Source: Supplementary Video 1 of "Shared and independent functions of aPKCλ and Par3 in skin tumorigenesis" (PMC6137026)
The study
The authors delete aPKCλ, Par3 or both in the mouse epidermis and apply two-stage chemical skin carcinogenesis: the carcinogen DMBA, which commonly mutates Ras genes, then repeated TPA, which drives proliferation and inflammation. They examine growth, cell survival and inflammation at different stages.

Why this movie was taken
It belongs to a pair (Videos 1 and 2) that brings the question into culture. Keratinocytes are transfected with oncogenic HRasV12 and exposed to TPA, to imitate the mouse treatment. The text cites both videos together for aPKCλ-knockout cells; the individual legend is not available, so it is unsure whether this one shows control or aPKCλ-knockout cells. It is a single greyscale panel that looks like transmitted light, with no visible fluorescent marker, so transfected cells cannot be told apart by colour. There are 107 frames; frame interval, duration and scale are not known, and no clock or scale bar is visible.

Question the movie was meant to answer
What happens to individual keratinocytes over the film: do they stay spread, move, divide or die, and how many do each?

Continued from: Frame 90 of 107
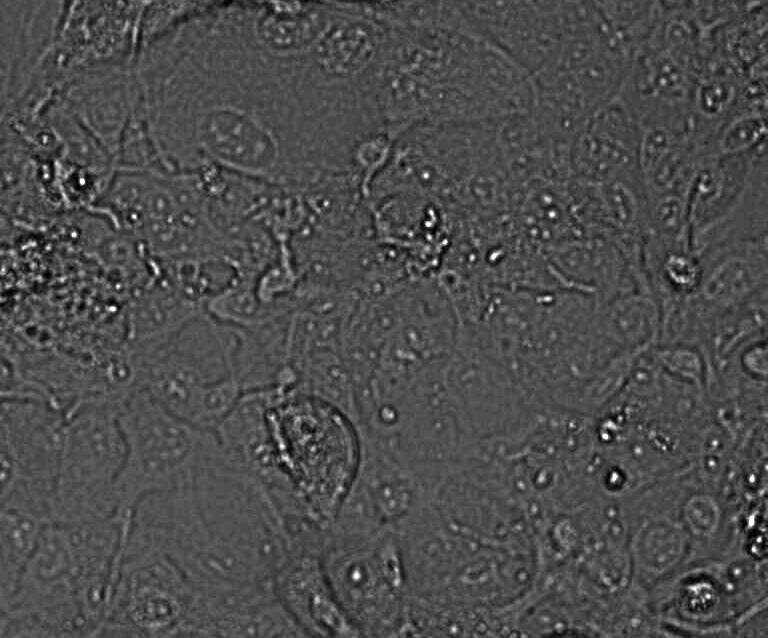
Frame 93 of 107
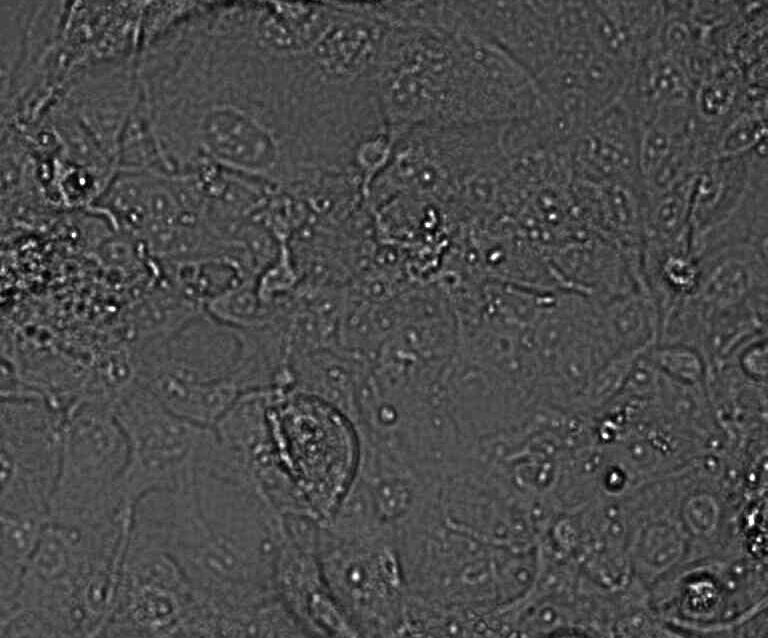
The cell below the thick cell keeps drawing in its sides and now meets the thick cell's tapered end. Its darkened border shifts inward a little further, and a short, thin line sharpens step by step across its upper end, reaching the thick cell's tip. This line probably marks the narrowing neighbour's upper margin where the two cells touch; a fold of the thick cell or a retraction fibre is also possible. The thick cell's arch and beaded flank barely change, so it is not letting go.

In the flat cell up and to the left, an open, angled margin bends into a rounder arc early on and stays that way. A lamella refolding as tension shifts would do this, though the lines are faint enough for contrast to contribute. The long, shallow border below it remains traceable throughout, so the cells on either side are still spread and in contact.

The compact cell and granular cells are little changed, and I see no division, detachment or clear death.

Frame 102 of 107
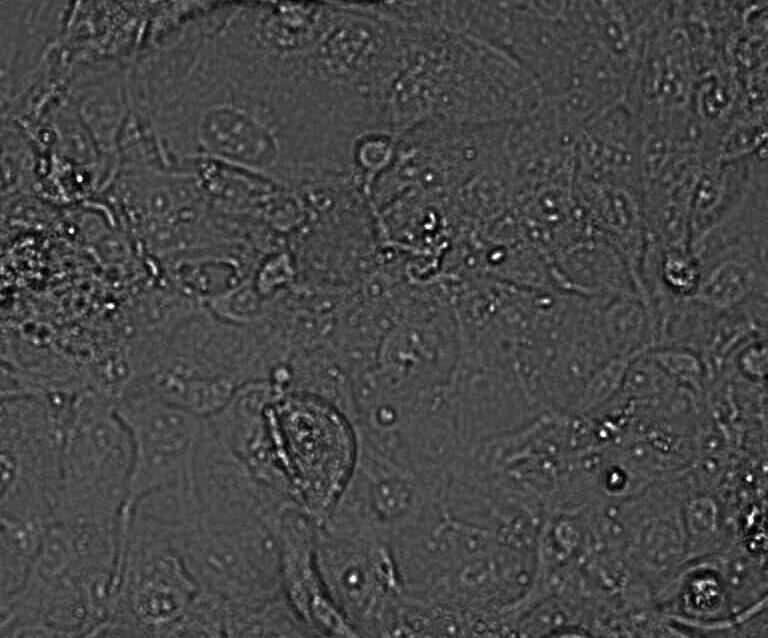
The cells are withdrawing or remodelling thin connections while staying attached. Below the strand, the branched piece beside the three-cornered membrane loses its stalk: the stalk thins and shortens over the later steps, leaving a compact, sharply rimmed body with almost no link to the part above. Actomyosin tension is probably drawing the membrane in as an anchor weakens, though a break or loss of contrast could hide the link. Next to it, the irregular, vesicle-lined arch lengthens into a nearly closed loop.

The cell below the thick cell narrows by about another quarter, its two sides now dark and almost parallel. The thin line at its upper end arches but stays at the thick cell's tip, so contact there probably persists.

Near the right margin, beyond the compact cell, curved rims grow around a pair of bright granules. A cell thickening, folding its membrane or engulfing debris could do this; it is too early to call rounding.

The stalked, ringed body near the central granules is the compact refractile body present from the start. It keeps its size and gains a stronger rim, so swelling is unproven. The thick cell keeps its arch; I see no division, whole-cell detachment or clear death.

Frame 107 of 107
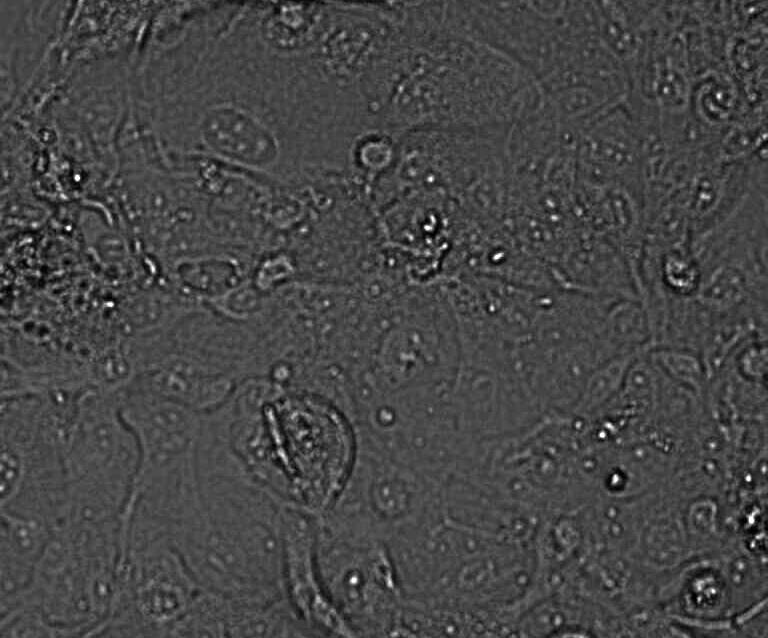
The sheet ends the movie still attached, with tension and membrane folding reshaping its thin parts. The cell below the thick cell narrows further, to less than half its width when its borders first showed, and its upper margin straightens across the thick cell's blunter tip. It is probably contracting and thickening along its length while still in contact. The thick cell's arch holds.

To the left, the curved border beside a nucleus now runs on into the old triangular process's tail as one continuous line, so that process has become a thin seam between spread cells. Below the strand, the compact body left by the branched piece flattens slightly, and no firm link to the part above returns.

Near the right margin, the rims around the pair of bright granules broaden into a tight coil. This is the nearest thing to a cell rounding up here, but folding or engulfment would look similar and the film stops before an outcome.

I identified no division or clear death. The visible behaviour was persistent spreading with edge and vesicle remodelling and little net migration. Without genotype, HRas marker or frame interval, this cannot be read as an aPKCλ effect, and the refractile bodies remain unresolved.

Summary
Keratinocytes hold a sheet together by balancing adhesion against actomyosin tension, while actin reshapes thin margins and vesicles move inside. HRasV12 and TPA can push growth, ruffling and uptake, but no marker shows which cells respond.

The sheet stayed attached throughout. Early on (frames 1–10), a lamella beside the thick cell folded and relaxed, probably by ruffling. Two vacuoles changed in the granular area: one at the upper cell's edge grew over frames 10–19 and then shrank slowly through frame 50; another, present at the strand's far end from frame 1, widened until frame 24 and collapsed by about frame 27. A small three-cornered body beyond the thick cell rounded and then flattened (frames 19–32). The strand separated, returned and separated again (frames 16–32), and a margin above it became taut by frame 50 and slackened by frame 61. A flat cell drew one side into a triangular process (frames 38–61) that slimmed to a thin seam by frame 107. The cell below the thick cell narrowed to less than half its width, mostly after frame 80. The thick cell kept its arch throughout. Times are frame numbers because the interval is unknown.

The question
The movie answers this partly. Cells that can be followed mostly stay spread and remodel their edges, with little net migration: the thick cell, the compact cell and the lower granular cell keep their places among neighbours from start to end. Two flat cells draw in their sides, and one small body flattens. I identified no divisions and no clear deaths. Two things could be early steps toward another fate but are unresolved: a refractile sphere that forms on the upper granular cell (frames 57–61), and rims that coil around a granule pair near the right margin (frames 96–107). The companion film, whose condition is also unlabelled, shows several cells condensing into dense, dark-rimmed bodies in similar-looking images, so large changes of that kind would probably have been visible here. This is still not a population count, since faint borders prevent tracking every cell. Refractile bodies present from the start could include cells that died earlier. Division or death rates, and effects of HRasV12, TPA or aPKCλ loss, cannot be obtained without time, markers, genotype and a matched control.

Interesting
First, the two vacuoles' growth and loss (frames 10–50) could be macropinocytosis, which oncogenic Ras stimulates in other cells [PMC4747341], or stress swelling. I am fairly sure both compartments changed, one fast and one slowly, but unsure of the cause. Fluorescent dextran, tagged HRasV12 and the inhibitor EIPA would separate these.

Second, cells redraw their margins without detaching: the border near the strand tightens and slackens (frames 38–61), and two flat cells narrow while keeping contacts (frames 38–107). This may reflect contractility on durable adhesions. I am fairly sure of the reshaping, less of the force. Myosin and E-cadherin reporters, traction microscopy and low-dose blebbistatin would test it, in control and aPKCλ-deficient cells.

Third, the thick cell and the compact refractile cell keep their forms while neighbours change. They could be differentiating, since TPA induces terminal differentiation in most epidermal keratinocytes in culture but only weakly in transformed ones [PMC1977240], or arrested or dying slowly. Persistence is well supported, the explanation is a guess. Involucrin staining, a DNA dye, a caspase reporter and longer timed imaging would distinguish these.

